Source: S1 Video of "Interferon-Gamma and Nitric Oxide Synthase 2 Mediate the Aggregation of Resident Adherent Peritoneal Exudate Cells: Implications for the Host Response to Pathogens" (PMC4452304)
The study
The authors culture resident adherent peritoneal exudate cells (APECs, about 80% macrophages, with a minor B220-positive population) from mice. They test how interferon-gamma and the nitric oxide-producing enzyme Nos2 affect the cells, comparing C57BL/6 (wild-type) with Nos2-/- cells and using drugs that act on the cytoskeleton.

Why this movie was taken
It is the untreated wild-type control for the live imaging set: C57BL/6 APECs with no interferon-gamma and no drug. Single panel, transmitted light in greyscale, no fluorescent marker. Imaged with a 40X objective on an inverted microscope at 37°C and 5% CO2, from 18 to 24 h of incubation, one image every 5 min, played at 9 frames per second. The file seems to hold more distinct frames than 6 h at 5 min would give, so the time per file frame is uncertain. No clock is printed. Scale bar 25 µm (bottom right); the text at top left is a video software label.

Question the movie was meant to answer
How do untreated wild-type cells behave over these hours, in position, shape and relation to their neighbours?

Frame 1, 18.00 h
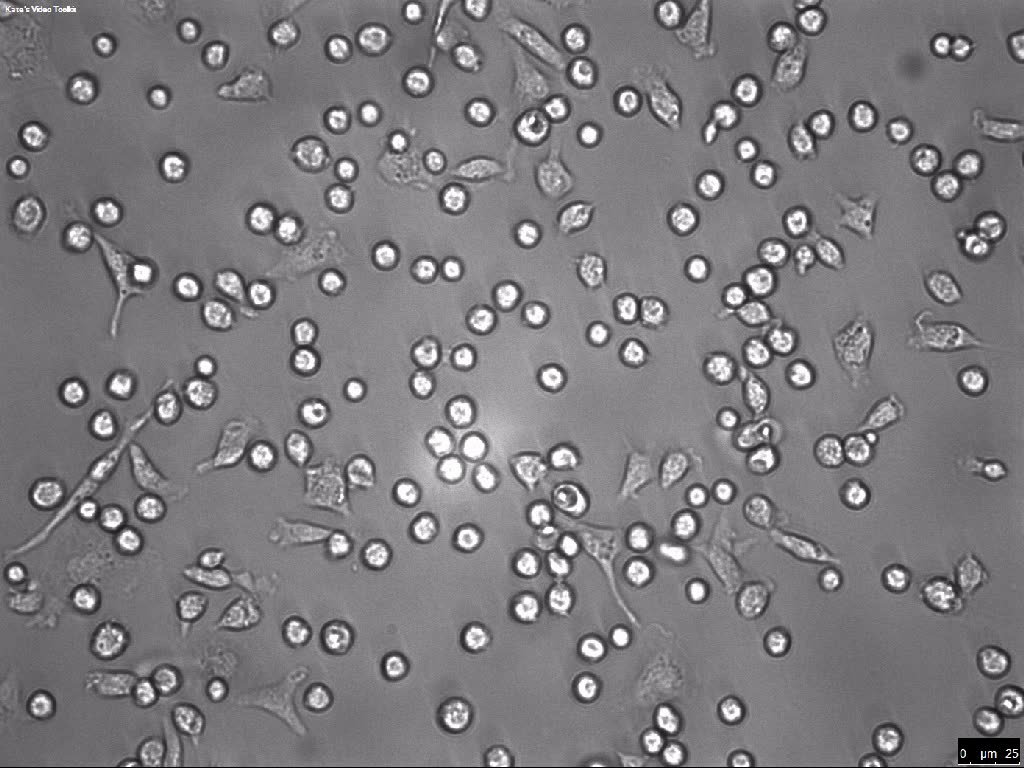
These are resident immune cells of the mouse peritoneal cavity, mostly macrophages with a smaller B220-positive, B-lineage population, now settled on a culture surface. A macrophage attaches through integrins and spreads by pushing out actin-rich lamellipodia. Myosin contraction and microtubules help it polarise and retract its rear, and it normally uses this machinery to patrol and engulf. In other work, interferon-gamma induces Nos2, whose nitric oxide can alter metabolism, adhesion and the cytoskeleton. Here there is neither interferon-gamma nor drug, so the movie sets the baseline for how wild-type cells move, change shape and contact one another.

At 18 h the population is mixed. Most cells remain compact and rounded, so they refract light strongly and look bright with dark rims; these are probably weakly spread macrophages plus some B cells, which shape alone cannot separate. A minority have adhered firmly and flattened into thin, granular sheets, and others are polarised into spindles or carry long, thin processes, probably trailing tails or exploratory extensions. Several cells hold rounded, vacuole-like compartments, possibly from engulfment or macropinocytosis. The cells lie scattered singly or in pairs and small loose groups, with wide free spaces and no large aggregates. A single frame cannot show whether those contacts are stable or passing.

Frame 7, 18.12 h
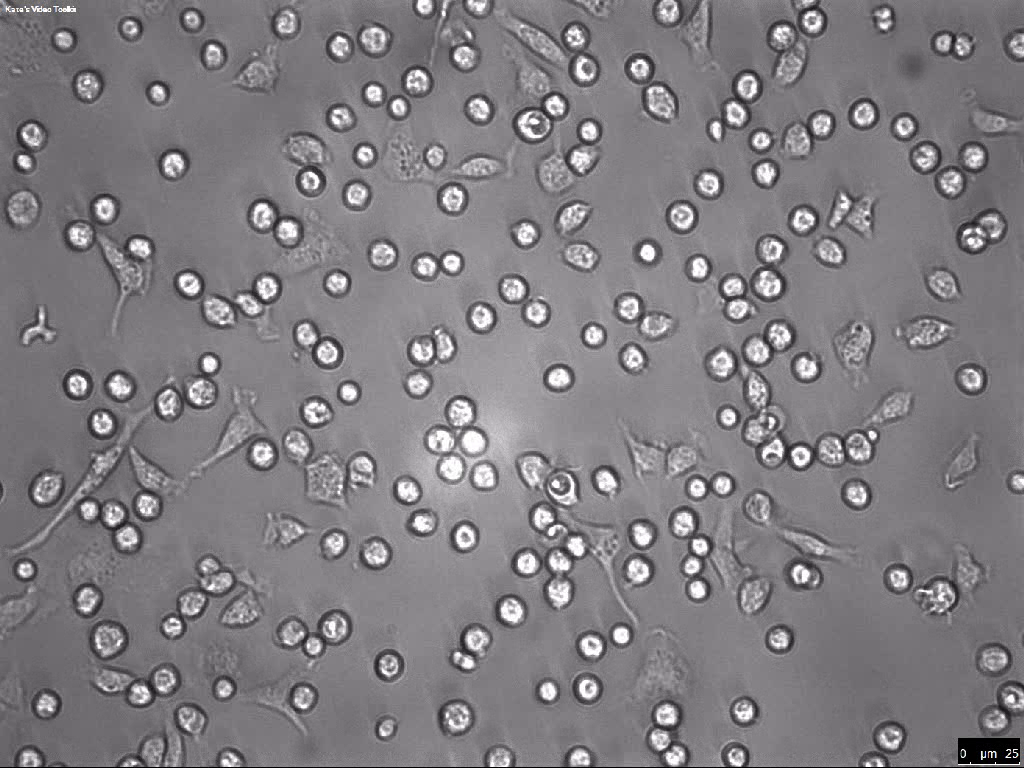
The wild-type macrophages are remodelling their adhesion cell by cell, in both directions and without a common heading. One member of a rounded pair near the centre flattens into a granular oval, and a large round cell elsewhere also spreads, probably as integrin contacts engage and actin pushes the edge outward. Meanwhile, a cell with a drawn-out tail pulls it in and becomes oval, as expected if myosin contraction outpaces rear adhesion. Another stretches into a long spindle.

Contacts are equally mixed. Two flattened neighbours close their gap and touch, while a round cell beside the vacuolated one appears to have moved away. The loose cluster of round cells and the triangular macrophage with its long tail barely change, so some cells stay anchored while others explore. The vacuolated cell still holds its large rounded compartment, so that structure is not fleeting, though its origin remains unclear. The file repeats its first image here, so all these changes lie between two consecutive images: the cells were not still and then suddenly active, and the changes cannot be timed as rates.

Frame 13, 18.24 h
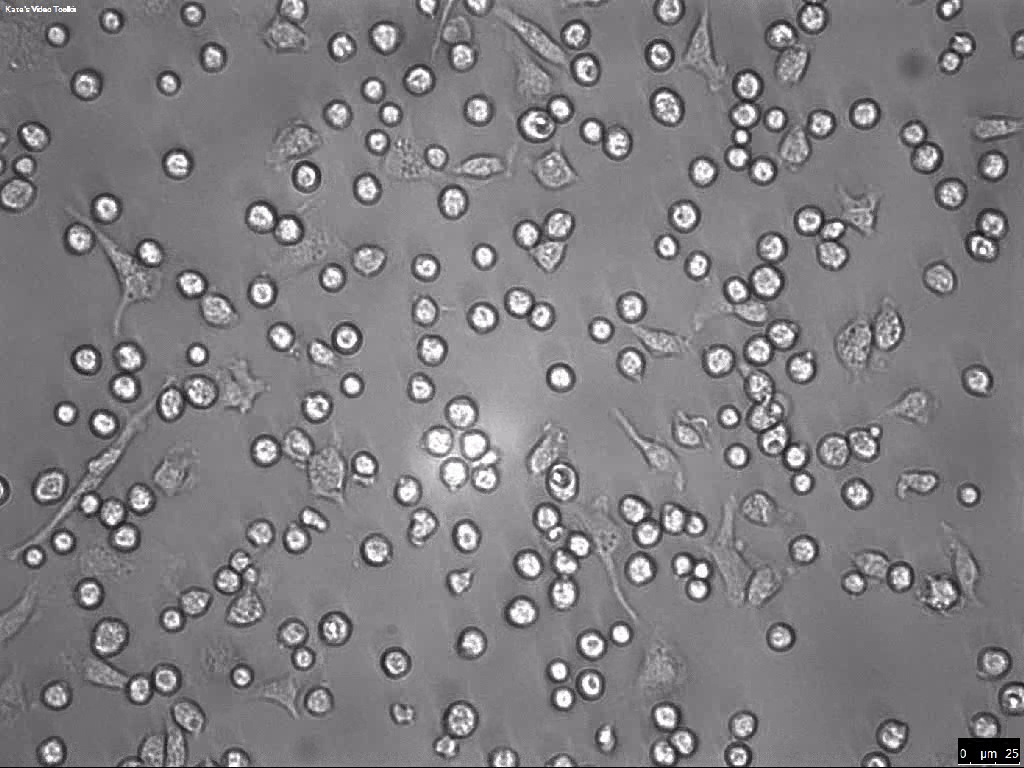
The wild-type macrophages keep switching between polarised and spread shapes, and many of their contacts prove temporary. The two flattened neighbours that had just touched separate: one draws out into a spindle, while the other contracts into a smaller cell with a ruffled edge. This suggests weak adhesion between them, pulled apart by each cell's own actin protrusion and myosin contraction. Contact also forms elsewhere, as a granular oval cell on the right moves beside a flattened neighbour.

A spindle-shaped cell below that pair travels about two cell widths toward a round cell and shortens, as expected if its rear released after its front advanced. A tailed macrophage on the left loses its long process and becomes a ragged-edged sheet, while an oval cell near the centre sharpens into a spindle. Several round cells shift without visibly spreading, perhaps through weak adhesion or passive drift. The central round cluster, the vacuolated cell and the long-tailed triangular macrophage hold their places.

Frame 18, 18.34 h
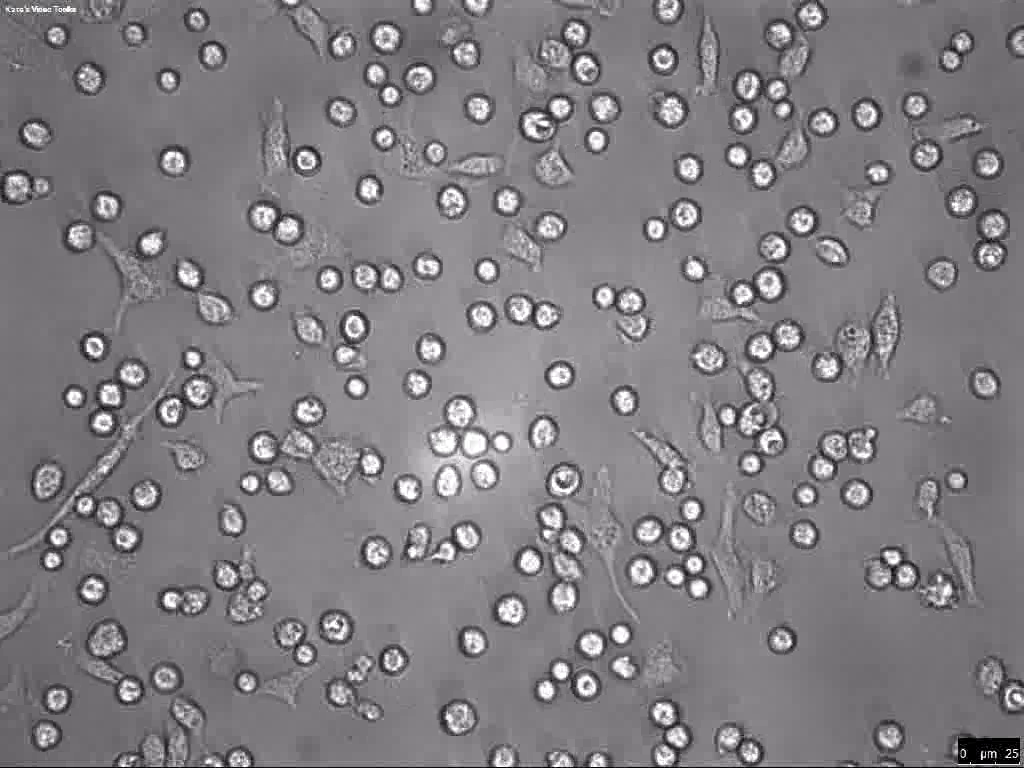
The wild-type macrophages can reverse their spreading as readily as they spread. The granular oval cell beside the vacuolated one first pulls in its edges, leaving a short tail, then ends as a compact, strongly refractile cell set apart from it. This suggests that its adhesions released and cortical myosin tension rounded it up, so some round cells are probably macrophages between spread phases. A spindle below a round cell likewise shortens and tucks in under it.

Others extend. The ruffled cell near the centre becomes a slender spindle, an oval cell at upper left elongates early, and the ragged-edged sheet on the left re-forms a long process, so its lost polarity was temporary.

Contacts turn over too: a trio above the centre breaks up as its flattened member moves off and the two round cells part, while the tailed spindle shortens against a round cell. The long-tailed triangular macrophage, the long thin cell on the left and most of the central cluster stay put, so this turnover is local rather than a collective migration.

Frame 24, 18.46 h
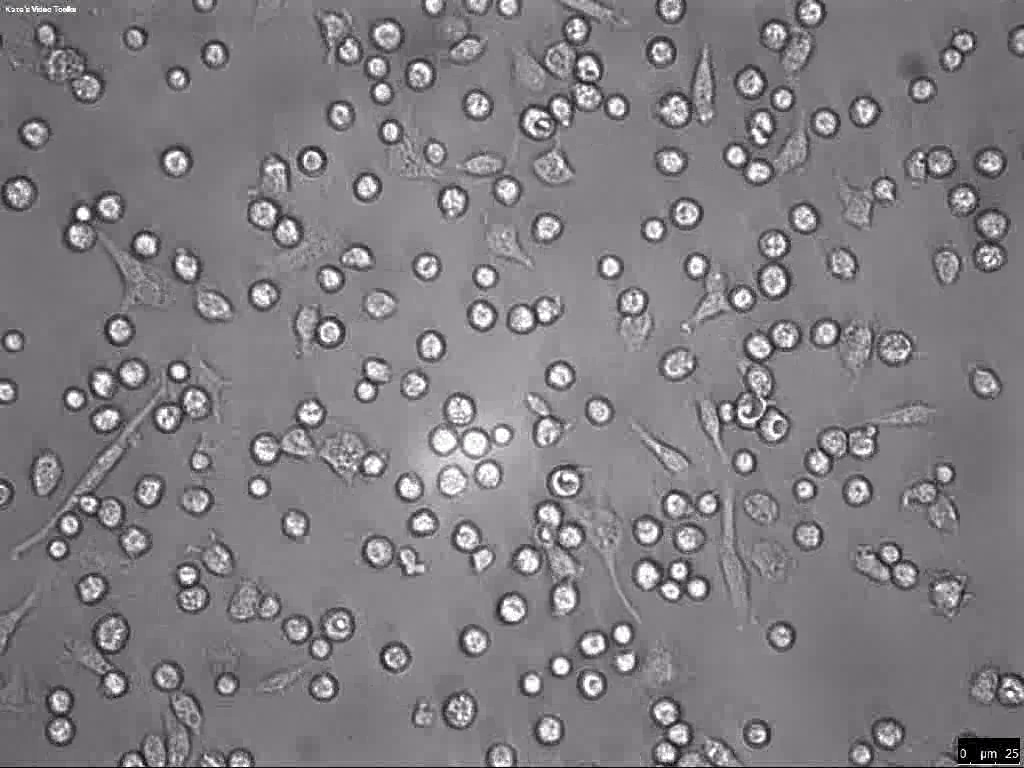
The wild-type macrophages can spread and retract again within this short interval, so a flat shape is often a passing phase. Right of centre, a rounded granular cell flattens into a pointed triangle, then pulls back into an oval. This probably reflects brief actin protrusion followed by adhesion release and contraction. Its flattened neighbour extends a thin process toward a round cell, then reorganises into a narrow body with its tail on the opposite side, so its polarity axis is also short-lived.

Farther right, a long spindle rounds into a strongly refractile cell, while a flattened cell nearby stretches into a spindle. On the left, the large sheet loses the lower process it had re-formed. A spindle to the right of the vacuolated cell separates from its round partner, yet another on the far right shortens and ends against a neighbour. The long-tailed triangular macrophage, vacuolated cell and most of the central cluster remain in place, so persistent anchoring and rapid remodelling still coexist.

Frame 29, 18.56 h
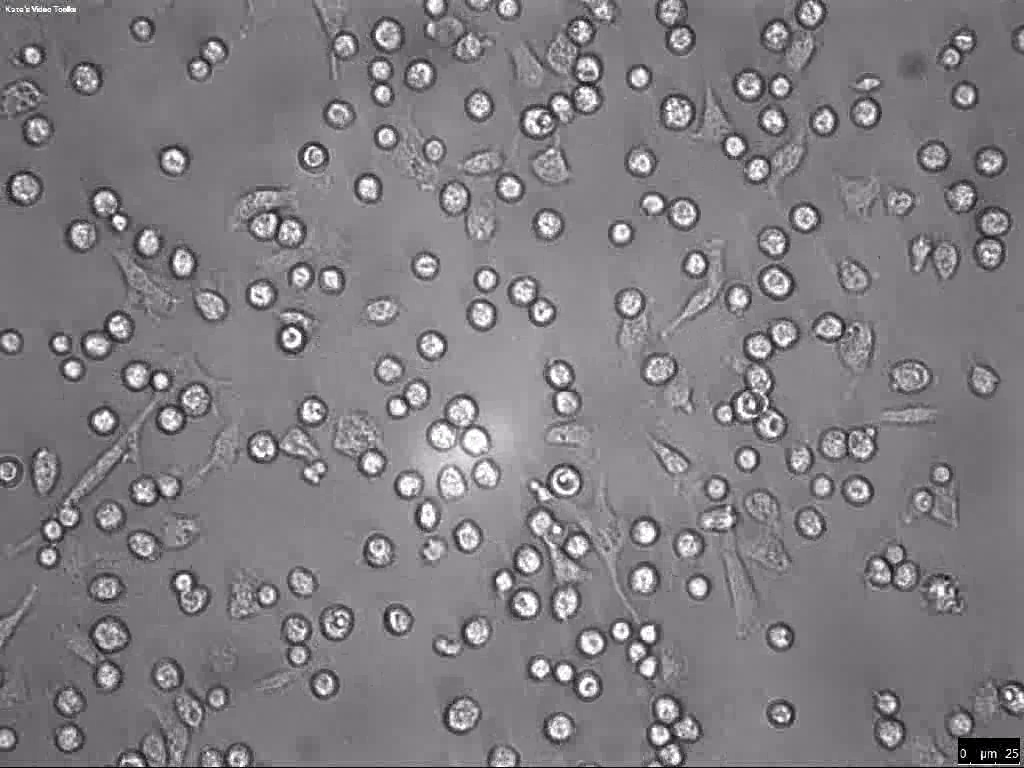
The wild-type population shows two styles of movement: small compact cells shift neighbours quickly, while larger macrophages mostly remodel in place. A small round cell leaves the edge of the central cluster, turns angular and ends as a pointed cell beside the vacuolated one. This shape change suggests active amoeboid crawling rather than drift; it could be a B-lineage cell or a small macrophage. The remaining cluster cells stay close together, so nearness there need not mean firm adhesion.

Just right of the cluster, a round cell spreads through an angular form into a thin, granular sheet, probably by actin-driven protrusion, while its round neighbour moves away and pairs with another cell. At upper right, a spindle broadens into a triangular sheet. Spreading again reverses elsewhere: on the far right, the flattened member of a trio rounds up against its partners. The vacuolated cell, long-tailed triangular macrophage and long thin cell on the left remain anchored.

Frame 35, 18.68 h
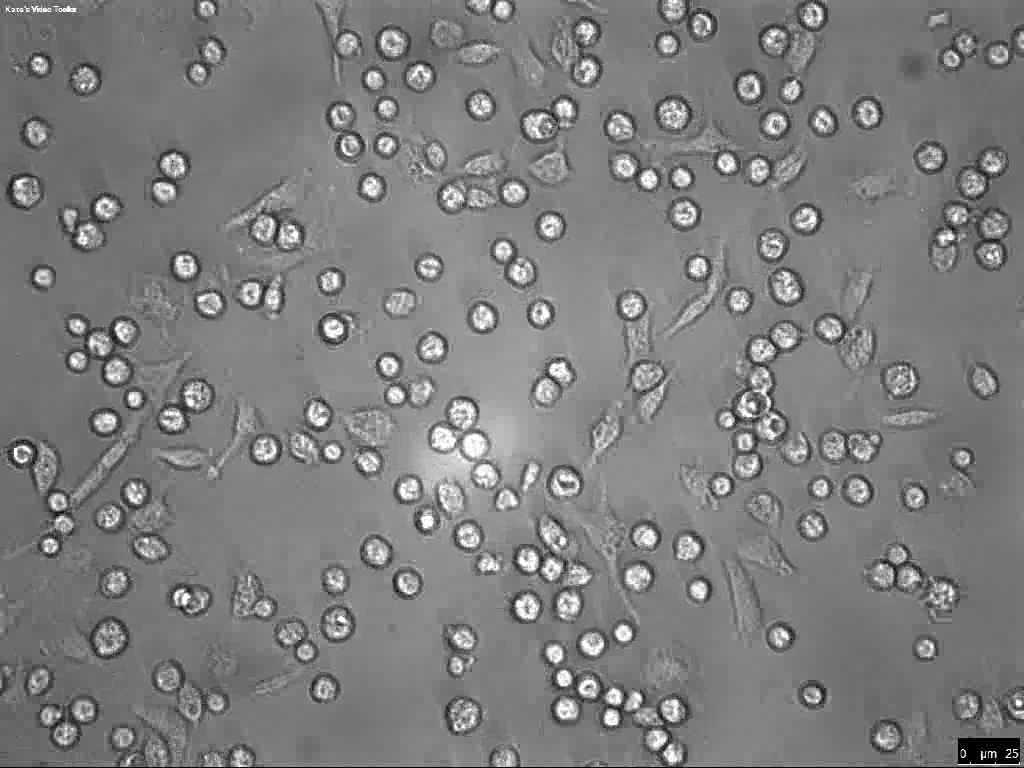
The wild-type macrophages keep rebuilding their polarity, and one now pairs a shape change with short-range travel. The flattened cell right of the central cluster first tapers into a wedge, then appears as a spindle farther along its pointed side, as expected if actin protrusion leads and the rear releases. At upper right the triangular sheet stretches sideways into a long process, while the tailed cell on the left loses its polarity and becomes a broad granular sheet.

Contacts form as well as break. A granular oval cell slips between two round cells above the centre, two pointed cells on the far right move up against round neighbours, and small round cells near the bottom regroup into a loose chain. The pointed cell beside the vacuolated macrophage no longer touches it, so that contact was brief. The vacuolated cell stays put, but its internal outline changes from a crescent to a band, perhaps as its compartment remodels or the cell tilts. The central trio and long-tailed triangular macrophage remain anchored.

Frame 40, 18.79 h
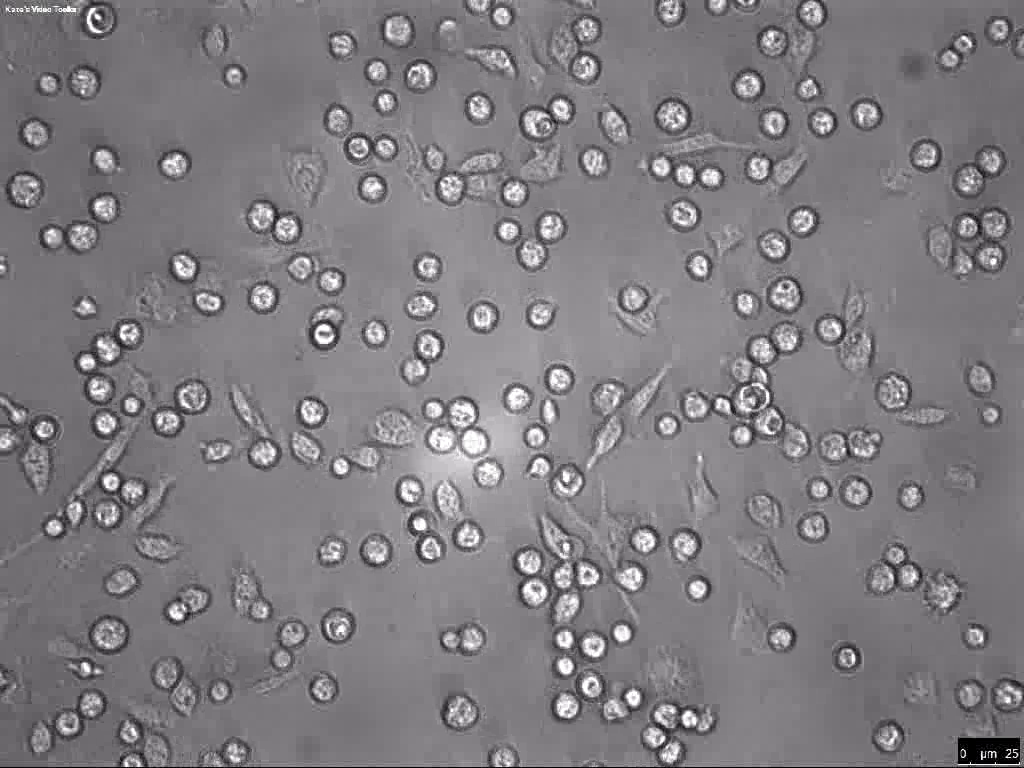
The wild-type macrophages reshape where they sit while small round cells travel between them, so contacts change even around anchored cells. One small cell first approaches the central trio and then joins its edge, a directed path that suggests active crawling. Others pass beside the vacuolated macrophage, where a teardrop-shaped one now rests. A small refractile cell touches the granular oval below the trio and then leaves.

Polarity also keeps turning over. Right of the trio, a flattened cell stretches into a long spindle almost end to end with another, probably by protrusion at one end with adhesion held at the other. On the left, a broad sheet near a round pair seems to gather into a compact granular cell clear of them, as expected if its edges released and contracted. Lower right, a long spindle appears to shorten into a triangle. The long-tailed triangular macrophage and long thin cell on the left stay anchored, and the population still forms no large aggregate.

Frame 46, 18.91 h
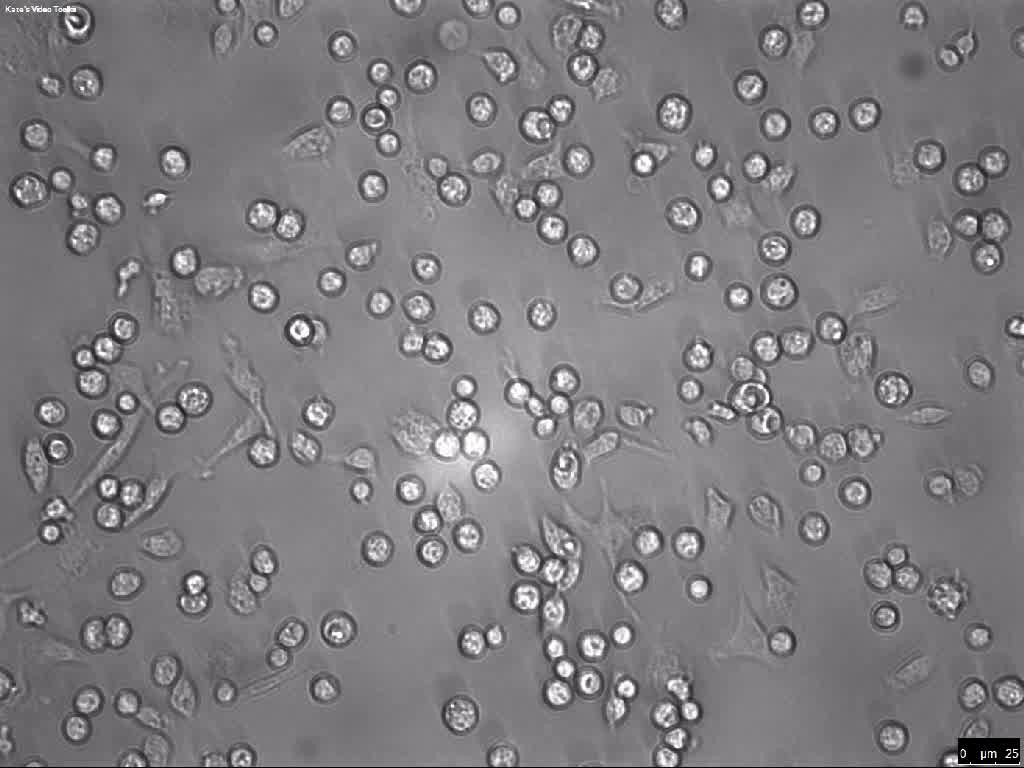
The wild-type macrophages are still trading one contact for another as each resets its own polarity. The two spindles lying end to end right of the central trio part: one first gathers its body behind a trailing tail, then appears as a compact cell, while the other shortens and sends long, thin processes the opposite way. Rear adhesion release with contraction, and protrusion at a new end, would explain both. At upper right, a long process is drawn in and the row of three round cells beside it disperses.

Contact grows at the trio, where the neighbouring granular oval spreads into a ragged sheet that reaches it, probably by lamellipodial extension. The small cell at the trio's edge slides around it, and others gather nearby into a short chain. The vacuolated macrophage elongates from round to oval yet keeps its place and compartment, so anchored cells also deform. The long-tailed triangular macrophage holds its position.

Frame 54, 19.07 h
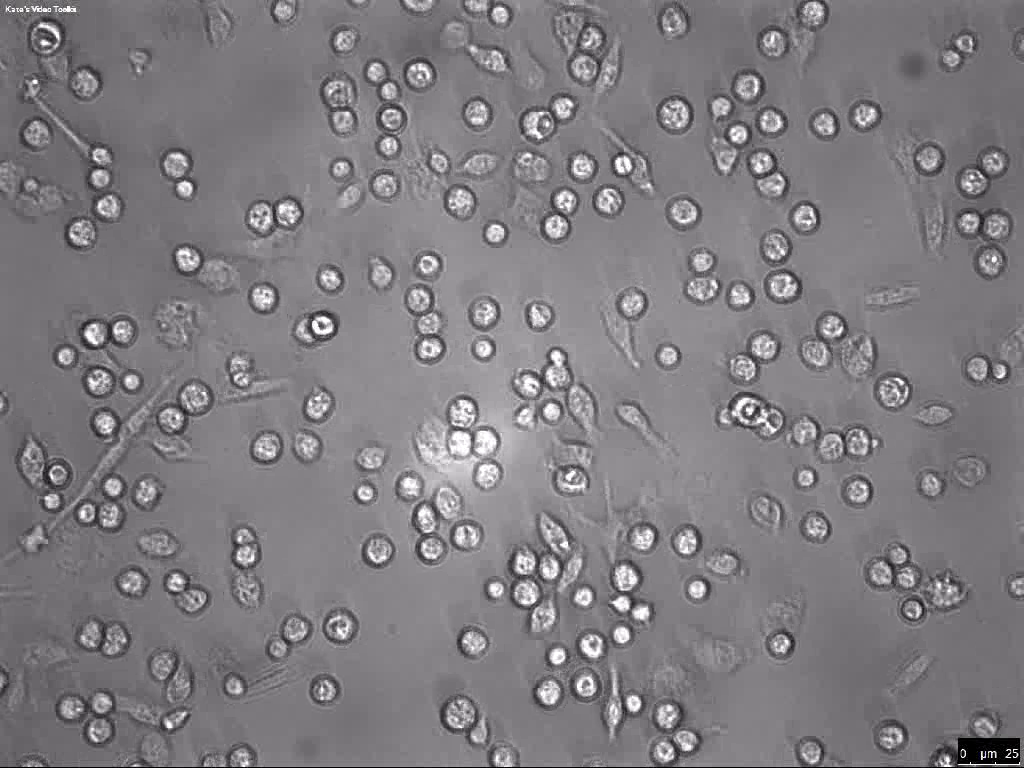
The wild-type macrophages continue to switch shape, and attachment to a neighbour does not fix their form. The tailed cell beside the vacuolated one draws in its process, fans into a triangle, gathers into an oval, then flattens against that neighbour, as expected if tail release is followed by new protrusion. The vacuolated cell rounds up again while keeping its compartment, so its elongation was temporary.

To the right, a wedge-shaped cell narrows, spreads thinly and compacts about two cell widths away, so remodelling probably drives a short crawl. The triangular cell lower right withdraws from its round partner and thins into a faint sheet. At upper left, a short tail at a round cell becomes a long, straight process, probably drawn out by traction at its far end.

The small cell leaves the trio's edge, but the trio and its adjoining sheet stay together. Even the anchored, multi-branched macrophage near the centre appears to shorten its lower tail while holding position.

